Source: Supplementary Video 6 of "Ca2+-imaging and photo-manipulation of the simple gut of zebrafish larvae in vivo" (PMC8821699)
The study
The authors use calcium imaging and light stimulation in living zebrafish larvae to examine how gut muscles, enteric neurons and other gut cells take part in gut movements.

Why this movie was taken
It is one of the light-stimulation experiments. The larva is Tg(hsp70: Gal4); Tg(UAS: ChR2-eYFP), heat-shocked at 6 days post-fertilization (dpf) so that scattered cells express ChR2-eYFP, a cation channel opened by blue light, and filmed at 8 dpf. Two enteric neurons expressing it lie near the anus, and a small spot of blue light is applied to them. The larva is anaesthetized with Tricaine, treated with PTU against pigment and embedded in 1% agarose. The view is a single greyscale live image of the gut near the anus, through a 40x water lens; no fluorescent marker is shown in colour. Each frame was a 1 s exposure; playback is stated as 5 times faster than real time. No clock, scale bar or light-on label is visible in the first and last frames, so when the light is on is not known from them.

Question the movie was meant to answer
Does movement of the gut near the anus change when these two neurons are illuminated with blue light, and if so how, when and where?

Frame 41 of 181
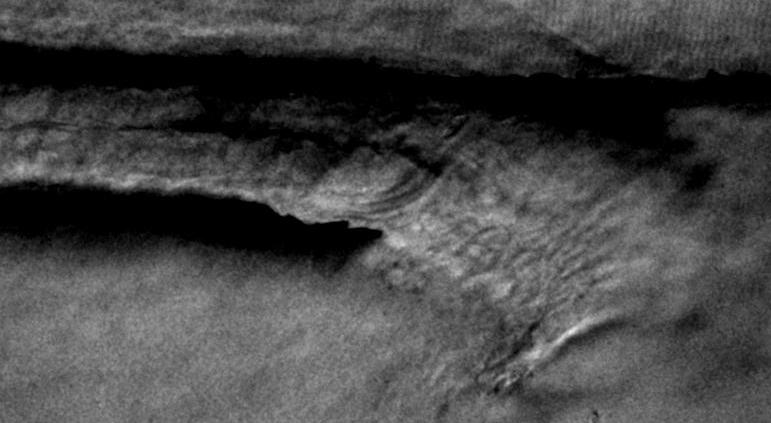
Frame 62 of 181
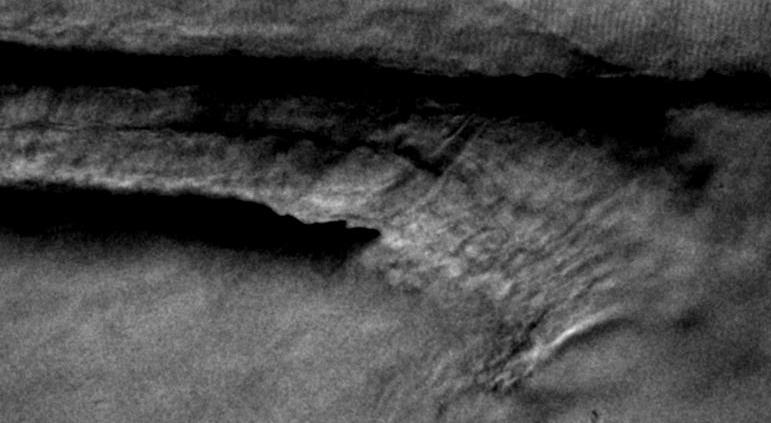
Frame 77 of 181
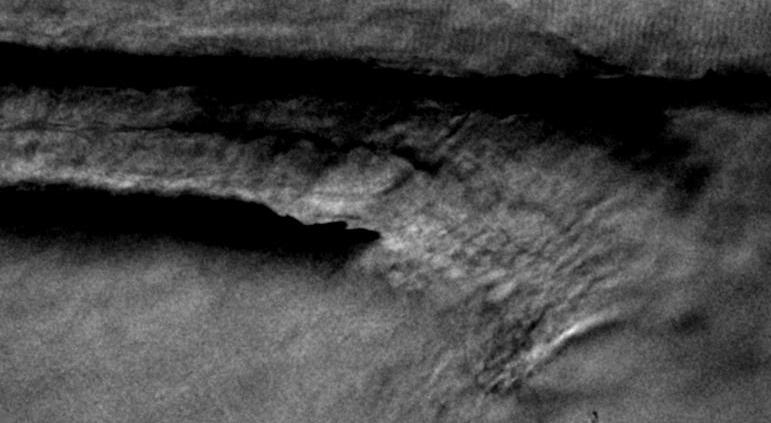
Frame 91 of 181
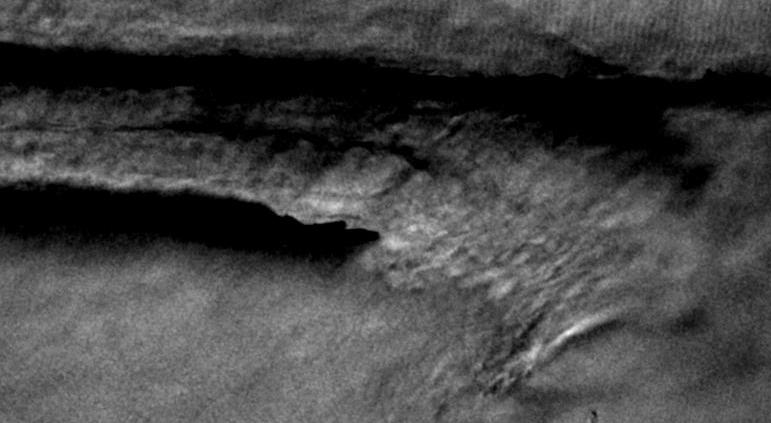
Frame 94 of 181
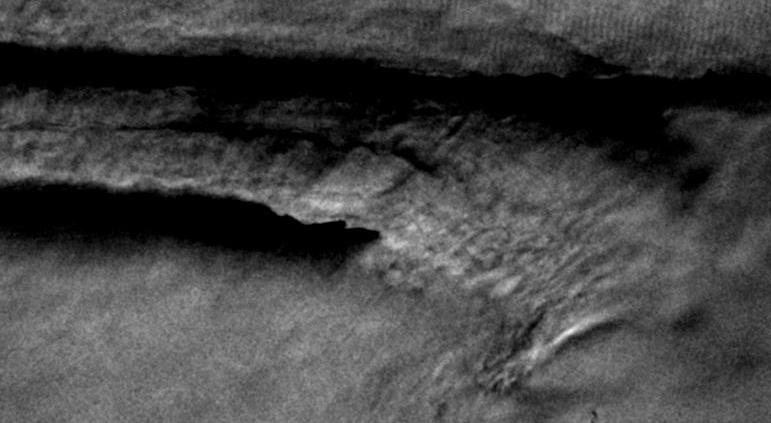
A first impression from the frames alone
The distal wall stays silent for 11-15 s after both light periods end. Seen in frames: the two bright patches go dark at about frames 62 and 150, yet the folds hold their places until about frames 73 and 166 and then shift again. Established: ChR2 closes in far less than a second, so the delay must arise downstream of the channel. Inference: a slowly cleared inhibitory signal, a second messenger in muscle or pacemaker-like cells, or a pacemaker that needs time to restart. The after-silence also rules out the added glow as the cause of the apparent stillness.

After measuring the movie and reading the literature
Gut stillness outlasts the light by ten-odd seconds
In one young zebrafish, after blue light aimed at two gut nerve cells went off, the end of the gut stayed almost still for another 10 to 16 seconds, both of the two times it was tried.

No test of cause could be run: these files contain no varied light length, no matched fish without the opsin, and no drug. What can be checked is whether the end of the gut stays still after the light goes off. It does, in 2 of 2 light periods in one fish.

Brightness steps place the light at frames 32-61 and 121-149. Wall motion drops from 2.41 to 1.37 in the first light, stays at 1.44 in frames 63-72, and rises to 2.67 from frame 73. The second time it is 1.23 in light, 1.32 in frames 151-165 and 2.82 from 166. Six analysis settings agree on 73 and 166, about 11 s and 16 s after light-off. None of 67 ten-second or 52 fifteen-second baseline windows was as quiet, and of 119 ways of sliding the dark record only the true one was.

Several measurements narrow this. Small twitches occur at 63-66 and 160-164, so the second delay is 10 s if these count; movements under about 2 px can be missed. If only large contractions count, the fish paused 17 s before any light, so the oddity is the loss of small movements. The bend upstream was also unusually quiet after the first light, though not the second, so the first after-silence was not confined to the wall.

The glow cannot explain stillness in the dark. A fast-closing channel cannot carry it either (established knowledge), but that puts the delay after the channel, not after the neurons. Slow transmitter action, continued firing, or a slow pacemaker restart are all untested. A silence of fixed length from light onset, 41 and 45 s, fits as well as a delay from light-off. Waiting for the next large burst, due every 12-14 s, remains possible. An unspecific light effect is only weakly opposed, because the GFP control was lit elsewhere. Other movies show dark pauses of 5-30 s in other gut segments.

The paper says only that movement 'was arrested immediately'. Its Fig. 6p nevertheless draws the delayed return; the supplement adds nothing. The nearest paper is therefore the source itself. Drug-induced neural silences of a minute or more are known in rat colon, while mouse passages describe escape or rebound around stimulus end. What is left as new is a measured delay that the authors plotted without comment: a modest lead, to be tested by varying light length.

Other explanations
1. Fixed-length silence set by light ONSET: 41 and 45 s from frames 32 and 121 to 73 and 166. All lights here lasted about 30 s, so this cannot be told from a delay after offset. Probability 0.2; overlaps the main reading.
2. Waiting for the next large burst, the wall being freed at light-off. For: strong bursts at 77-79, 91, 103, 117-119 lie about 12-14 s apart, and large contractions pause up to 17 s before light. Against: small movements fill those intervals in the baseline and are missing after light (0 of 67 windows); autocorrelation shows no clear rhythm (lag 12: 0.16, lag 14: 0.20). Probability 0.2.
3. Chance pause. For: long pauses in other fish and segments. Against: only 1 of 119 alignments as quiet. Probability 0.05.
4. Unspecific light or heat effect. Against, weakly: the GFP control shows no consistent stop, x 600-950 energy 2.84 before, 3.35 in light 1, 2.33 between, 2.45 in light 2. But driver and site differ, so there is no matched control. Probability 0.12.
5. Artefact (glow, drift, detection floor). Against: glow gone, slow drift (about 6.5 px over the movie), six settings agree. Movement below 1-2 px may persist. Probability 0.03.

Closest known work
Nearest: PMC8821699 (opened), the source itself: reports the immediate arrest and plots, unremarked, the delayed return. Left as new: the measured delay (2 of 2) and its test against baseline.
PMC10478362 (opened, passages): blue light on ChR2-bearing grafted enteric neurons in nNOS-null mouse colon gives relaxation then rebound contraction. Same: optogenetic neural inhibition of gut. Different: rebound, no post-light silence in the passages read.
PMC5900014 (opened, passages): in mouse small-intestinal interstitial cells, nerve stimulation silenced calcium events for about 2 s; they escaped during the 5 s stimulus and rose after it. Different timing, tissue and stimulus.
PMC6416298 (opened, passages): nitric oxide from enteric neurons suppresses calcium signalling in these cells in mouse colon. Candidate mechanism; no recovery delay in the passages read.
PMC7891183 (opened, passages): xenin25 silences rat distal colon for 71-322 s, an inhibition reduced by nerve block and shortened by blockers of nitric oxide and VIP signalling. Same kind of long neural silence; drug, so no off time.
PMC10245550 (abstract opening only): optogenetic control of chick embryonic gut.

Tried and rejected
Raw frame differencing: too noisy, replaced by locally normalised images. Glow masking: rejected, silence persists in the dark. Absolute silence: rejected (twitches at 63-66, 160-164). Strict locality: weakened, the bend was also quiet in 63-72. My earlier statement that no other pause exceeds 6 s: holds only for the strict threshold; looser ones give 9-17 s before light. First injection test: failed to detect the injected motion, so a local-peak measure was used and its limit stated. Wall rhythm by autocorrelation: none clear. Ten literature searches found no paper timing recovery after optogenetic arrest of fish gut; only open papers' titles and abstracts were searched.

